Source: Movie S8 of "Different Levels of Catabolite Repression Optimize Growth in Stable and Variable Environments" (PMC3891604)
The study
The authors grow budding yeast (Saccharomyces cerevisiae) in changing carbon sources, evolve a laboratory strain by cycling it between glucose and maltose, and compare growth and MAL gene regulation in the ancestor and the evolved isolates. MAL genes are needed to use maltose; MALS encodes maltase.

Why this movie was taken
It shows the ancestral strain (from a modified S288c) carrying MALS-mCherry, for comparison with movies of an evolved isolate. Cells were pregrown in mixed maltose + glucose medium (24 h in the matching experiment) and filmed in the same mixture, between a coverslip and an agar pad. Single panel: brightfield in grey, mCherry in red, reporting MALS expression. The related figure legend says a fluorescent particle is included in the ancestral image as a check on signal detection. Methods for this experiment give brightfield every 5 min and mCherry every hour; the interval between the movie's frames is not stated, and no clock or scale bar is visible.

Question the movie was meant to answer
How do ancestral cells grow in mixed glucose and maltose, and do they or their descendants express MALS, and if so when and in which cells?

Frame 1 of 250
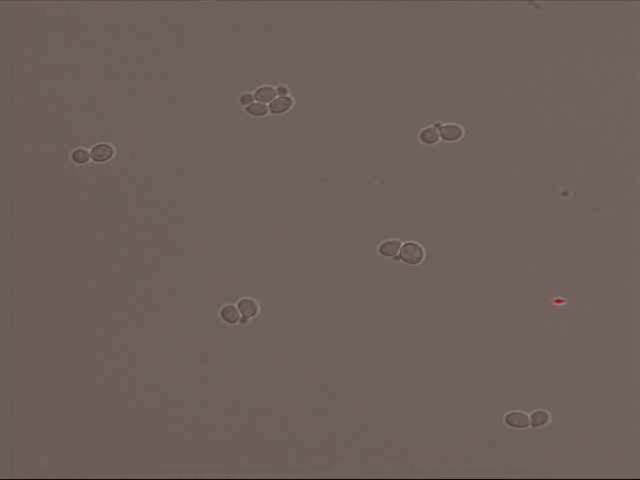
These budding yeast are proliferating on a mixture of two sugars, and they appear to be doing so without making detectable maltase. Glucose enters through hexose transporters and goes straight into glycolysis. Maltose has to be imported by a proton-coupled permease (MALT) and split into two glucoses by maltase (MALS), and both genes are switched on by the maltose-responsive activator MALR. From other work, glucose overrides this induction: the Mig1 repressor shuts down MAL promoters, and the permease is removed from the membrane, so less inducer gets in. MALS-mCherry therefore reports whether an ancestral cell escapes repression while glucose is present, or derepresses later if its descendants use the glucose up.

Six small founder groups, mostly pairs, are in active division. Several carry tiny new buds beside the junction between two larger cells, and the largest group has four big cells with two small buds. Budding next to the previous division site fits the axial pattern of haploids, though ploidy is not stated. No cell shows mCherry despite pregrowth with maltose. The only signal comes from an isolated speck with no cell around it, presumably the control particle, so detection works and MALS is probably repressed, although weak basal expression could go unseen.

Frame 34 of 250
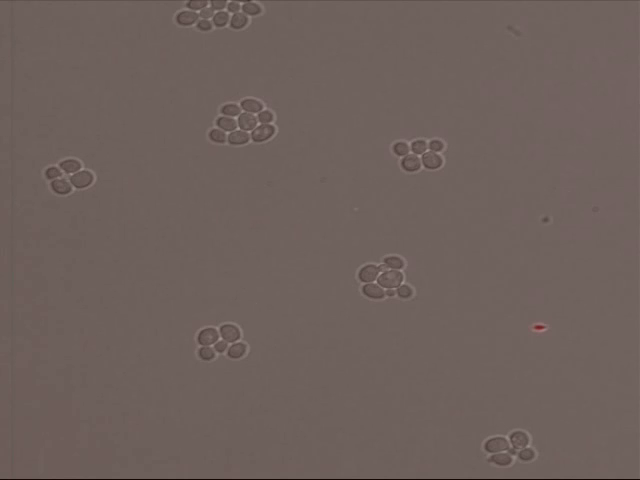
The ancestral cells are growing well on the sugar mix without detectable MALS, which fits glucose alone paying for this growth. The six original groups have gone from about 19 cells and buds to roughly 34. Pairs have become compact clusters of four to seven bodies, and the largest group now has at least eight. Until the last frame no cell or bud changed at all, then every group jumped forward together. The movie was most likely holding one time point, so the stillness is no lag and frame number gives no doubling time. The crowded group at the field edge came into view when the field shifted.

The new cells lie against the original junctions, and the pairs have folded into four-cell packs. This supports budding beside the previous division site. Fresh small buds in several clusters show that the next cycle has begun.

No mother or descendant shows mCherry, while the control particle still does. Glucose repression of MAL genes is the likeliest cause, since these tiny clusters have probably consumed little of the pad's glucose.

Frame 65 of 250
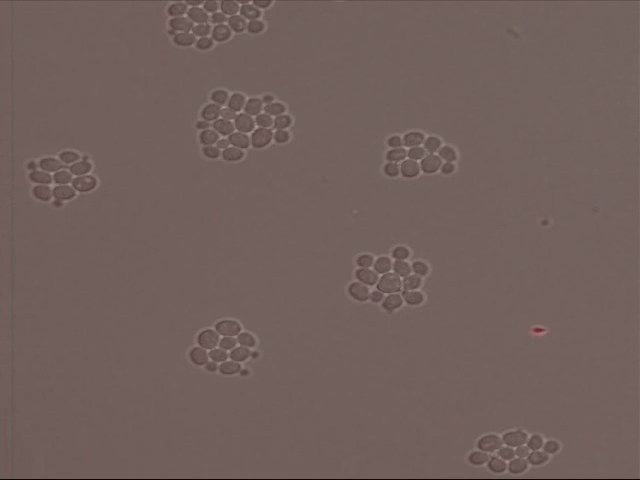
The ancestral cells have gone through about one more round of division, still without clear MALS expression, so glucose probably continues to fund growth. The six tracked groups have risen from roughly 35 bodies to about 75-80, and the largest now has around 20. Every group expanded by a similar factor, so most lineages seem to be contributing and no lineage is visibly arrested.

Daughters stay packed against their mothers, building flat one-cell-thick microcolonies. Tiny buds now project from the rims of several groups, showing that peripheral cells have already entered another cycle.

The cells and the bare pad are both slightly redder, so this is no evidence of MALS-mCherry induction; the control particle remains distinct.

All groups stay frozen at first and then expand together, just as in the previous interval. A held movie frame explains this better than a shared growth pause.

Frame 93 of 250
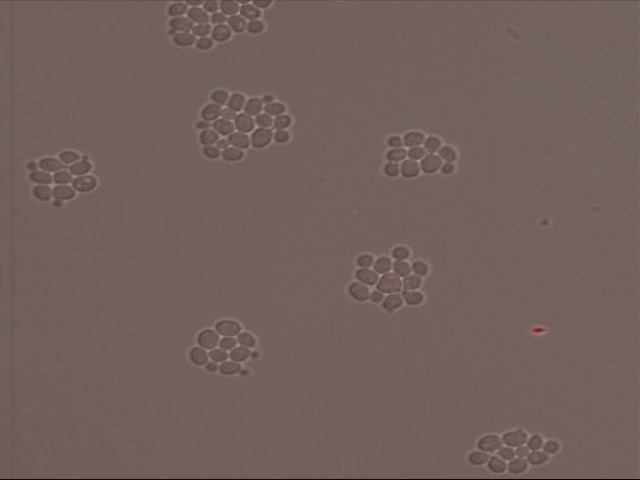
The ancestral microcolonies show no growth, budding or new MALS expression over this interval. Every cell keeps its size and neighbours, and even the tiny rim buds, which should be enlarging fastest, are unchanged. Yeast that had just doubled would be unlikely to stop in every colony and at every bud stage at once. Glucose exhaustion is also a poor explanation, because cells already committed to budding usually finish their buds as they slow down. The movie is almost certainly holding a single time point, so this stretch cannot be read as a diauxic lag or an arrest.

This is the third such still stretch in a row, so the movie advances in a few large jumps and frame number is not a steady measure of growth time.

No cell shows distinct mCherry while the control particle stays bright, but because the image is held, this adds no new evidence that MALS remains repressed.

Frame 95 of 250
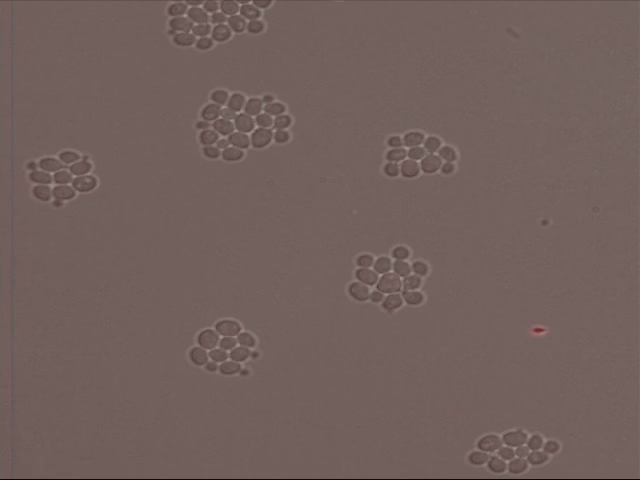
The ancestral microcolonies did not visibly change over this very short interval. No cell enlarges or shifts against its neighbours, and the small buds on the colony rims stay the same size. This fits the held time point suggested in the last note, so the stillness says nothing about whether the cells are running short of glucose or entering a lag.

MALS-mCherry expression does not rise either. A few of the larger cells, such as the big one at the centre of the middle colony, look very slightly redder than the pad. That tint was absent when this same still image first appeared and came in without any cell moving or growing, so it is a compression effect and not induction or autofluorescence; it is also far weaker than the control particle. Glucose repression of the MAL genes remains the likeliest state, with no new test of it here.

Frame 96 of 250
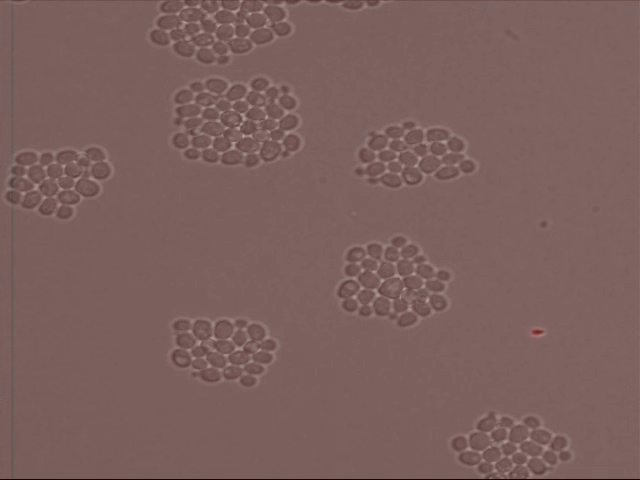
The ancestral cells have kept growing exponentially without switching on MALS, so glucose repression probably still holds. All six tracked colonies advance together, from roughly 75-80 bodies to about 160-170; the one around the large central cell goes from about 13 to 30. The two previous steps multiplied numbers by about 1.8 and 2.2, so if the steps are equally spaced, growth is not slowing and no diauxic lag has begun. This jump in a single frame confirms that the earlier stillness was a held image.

New daughters fill the rims, while others are wedged between older cells. In several interiors, including beside that large central cell, bodies overlap with altered contrast. Crowded buds have probably begun to push over their neighbours, so the colonies are no longer strictly one cell thick.

No mother or descendant stands out in mCherry. The picture turns markedly redder at this jump, but the bare pad reddens just as much as the cells, so the change is background; the control particle remains distinct.

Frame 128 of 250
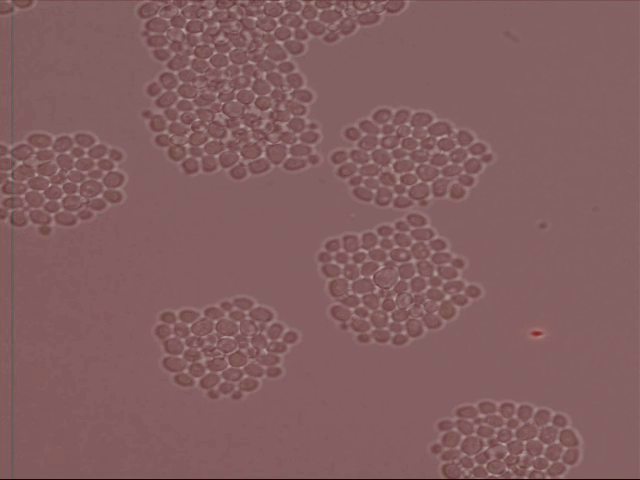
The ancestral cells have completed roughly another doubling without distinct MALS expression, so glucose is probably still paying for growth and holding the MAL genes off. The colony around the large central cell rises from about 30 bodies to nearly 60, and its neighbours expand similarly. The held images change at roughly even frame intervals, so if these represent equal times, growth remains near exponential with no sign of a diauxic lag. Small buds on the rims show that peripheral cells are still cycling.

The largest colony has grown into the group at the field edge, so these lineages now share local sugar; the other tracked colonies are close to one another but still separated by narrow strips of bare pad. Overlapping bodies in the merged colony and the lower colony support my idea that crowded interior cells are being pushed out of the single layer.

Cells and bare pad redden together and unevenly, probably through background or display scaling. No individual cell or lineage stands out in mCherry, though a weak, uniform rise could be hidden.

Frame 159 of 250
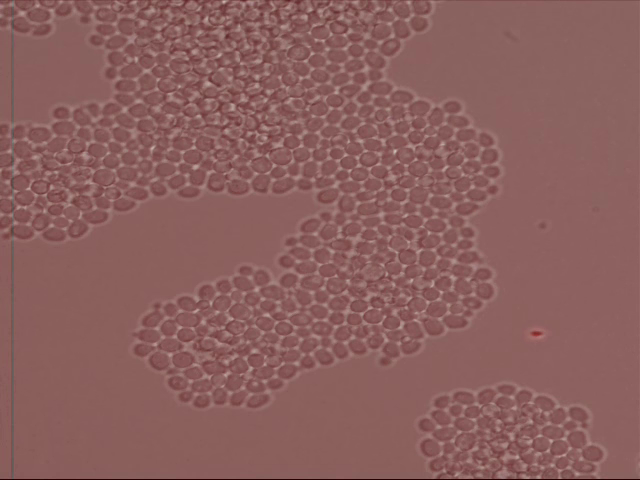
The ancestral cells have kept proliferating on the sugar mix without distinct MALS induction, so glucose probably still feeds growth and represses the MAL genes. The tracked colonies are again roughly twice as populous, but overlap now makes counts and subtle slowing hard to judge. Small buds on several rims show that peripheral cells are still cycling.

All but the lower, detached colony have met to form one continuous sheet. New cells bridge the gaps, and some at the seam between the right-hand and central colonies look flattened, probably squeezed by growth from both sides. The upper interior has become a jumble of overlapping bodies, and the large central cell is now partly obscured; confined daughters are evidently piling up as well as spreading. This crowding should lower glucose in the interior first, so derepression there would be the place to look.

Cells and empty pad redden together, however, and no interior or rim cell stands out in mCherry. Weak uniform expression could still be hidden.

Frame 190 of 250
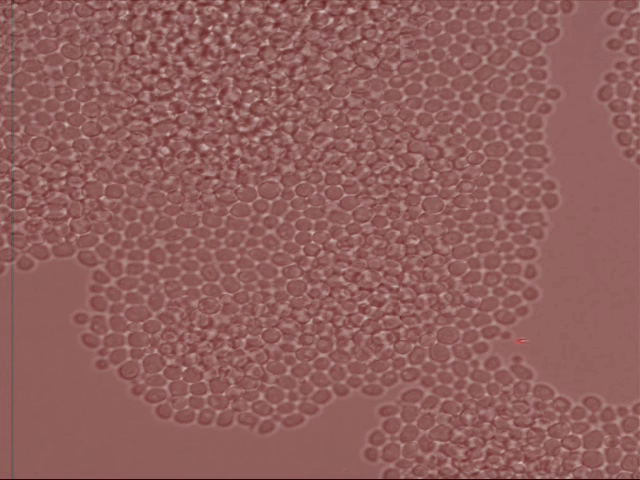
The ancestral cells have gone on dividing at close to their earlier pace, without distinct MALS expression, so glucose probably still supports growth and represses the MAL genes. The sheet now covers well over half again as much pad while also thickening, which fits about another doubling, although overlap and cells leaving the field rule out a count.

Descendants have filled the bay between the colonies mostly as a neat single layer, and the lower colony has joined the sheet. The old colony centres have instead widened into jumbled piles. Cells evidently spread where pad is free and are pushed out of the layer where neighbours confine them. Small buds on the outer rim show that peripheral cells are still cycling.

The upper pile looks redder because its overlapping cells cast stronger brightfield shadows; averaged over many cells it is no redder than the bare pad, so crowding has not brought detectable induction there. No cell or lineage stands out in mCherry. The control particle is still detectable but has shrunk to a thin streak, so weak induction is harder to exclude.

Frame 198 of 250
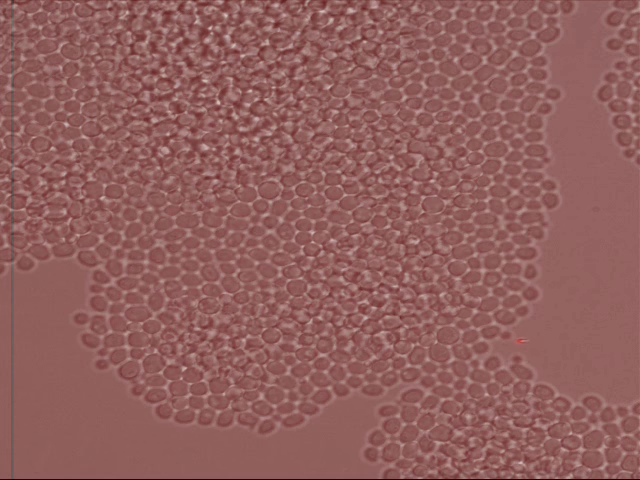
The ancestral sheet did not visibly change over this short interval, and the movie is most likely holding one time point again. Every cell keeps its size and neighbours: the tiny buds on the free rim are no larger, the gap to the neighbouring colony has not narrowed, and even the jumbled piles keep the same arrangement of overlapping cells. Slowing growth from glucose depletion would probably begin in the crowded interior and still let rim buds finish enlarging, so simultaneous stillness everywhere is not evidence of a diauxic lag.

MALS-mCherry does not rise in any cell or lineage, including the thick interior where glucose should fall first, while the control particle persists as the same small streak. If the image is held, this is no new test of repression. Whether these crowded descendants are still growing on glucose, or are starting to derepress MALS, has to be judged at the next real update.

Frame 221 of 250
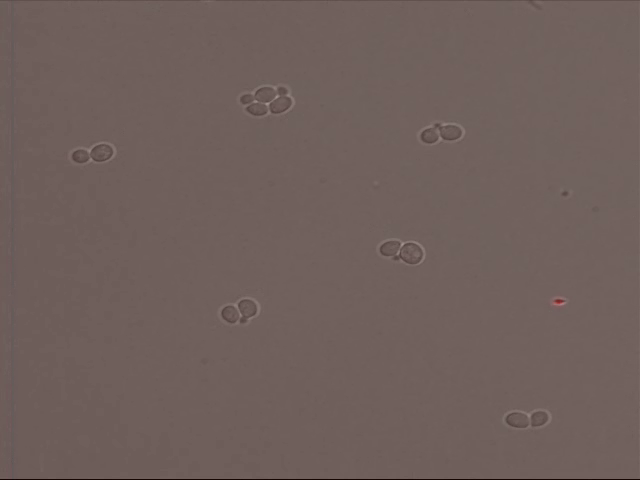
The ancestral population has not collapsed; the movie has almost certainly restarted. The same six founder groups are back, with the same pairs, tiny junction buds and four-celled group with two small buds, about 19 bodies in all. No yeast process could return a dense sheet to its founders, so this is a return to the start and not a later response to the sugars.

The sheet was still unchanged shortly before the switch, so the update I was waiting for did not appear, and glucose exhaustion or late MALS derepression remains untested here.

Set beside that sheet, the founders show what the lineage achieved: roughly five to six doublings, by my approximate counts, with no cell distinct in mCherry at either end. Founders without visible MALS-mCherry also give no sign of maltase inherited from pregrowth. Sustained growth on glucose with MAL genes repressed remains the likeliest explanation, although the redder late background could hide weak expression.

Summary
Budding yeast can feed glucose directly into glycolysis, but maltose needs a permease and maltase. In other work, glucose represses these MAL genes through Mig1 (PMC4094228) and helps remove the permease. The ancestral cells behave as this predicts: they proliferate without distinct MALS-mCherry.

Six founder groups, about 19 cells and buds (frame 1), reach about 34 by frame 34, 75-80 by frame 65 and 160-170 by frame 96. The movie contains only seven images, each held for 31-33 frames, so frame number gives order but not growth rate. A companion movie of an evolved isolate has the same seven-image layout and a clock showing about 1.5 h per image; if that holds here, which is a guess, the run lasts about 9 h. Numbers roughly double at each new image, with no visible lag or arrested lineage.

Daughters pack beside their mothers, first in flat microcolonies. Bodies overlap by frame 96, the largest colony has merged with the group at the field edge by frame 128, and by frame 190 a broad sheet has single-layer margins and jumbled centres. Rim buds show that division continues. By frame 221 the movie has restarted from the founders.

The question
The movie answers this for visible expression. Ancestral cells grow readily in mixed sugars, through about five to six approximate doublings, and neither founders nor descendants show distinct MALS-mCherry. Frames 1, 93 and 96 show this best, because cells are separable and the control particle is bright. Frame 190 extends it to the dense sheet: cells and bare pad redden equally, so the reddening is background, and even the piled centres average no redder than the pad. In the companion movies, evolved cells with the same reporter in the same mixture stand far above a similarly reddened pad, some from the start and others in switching sectors. Nothing like that occurs here, though display settings may differ and weak or uniform expression could still be hidden.

Glucose repression is the likeliest explanation, and induction in the evolved isolate shows that this mixture can support expression, but neither sugar use nor repression is measured. The movie restarts before any visible slowdown, so later derepression after glucose loss remains untested.

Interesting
First, all six founder groups expand by similar factors, roughly 3.5 to 4.5 times in area by frame 65. This suggests little lineage-to-lineage variation in growth, with no slow subgroup preparing for maltose. I am moderately sure, given six groups and coarse sampling. Tracking division times across hundreds of founders, in mixed sugar and glucose alone, would test it.

Second, old colony centres pile up while newly filled ground stays mostly one cell thick (frames 96-190). Confinement probably forces daughters out of the layer, and crowding could create local glucose gradients. I am confident of the overlap but unsure of gradients. Three-dimensional imaging on pads of different stiffness, with a glucose-responsive reporter, would separate mechanics from nutrition.

Third, one founder already looks large and probably persists as the outsized cell at its colony's centre (frames 1, 93 and 96). It could be an older mother or have higher ploidy; I have low confidence in either cause. Bud-scar staining, DNA content and continuous tracking would distinguish them.

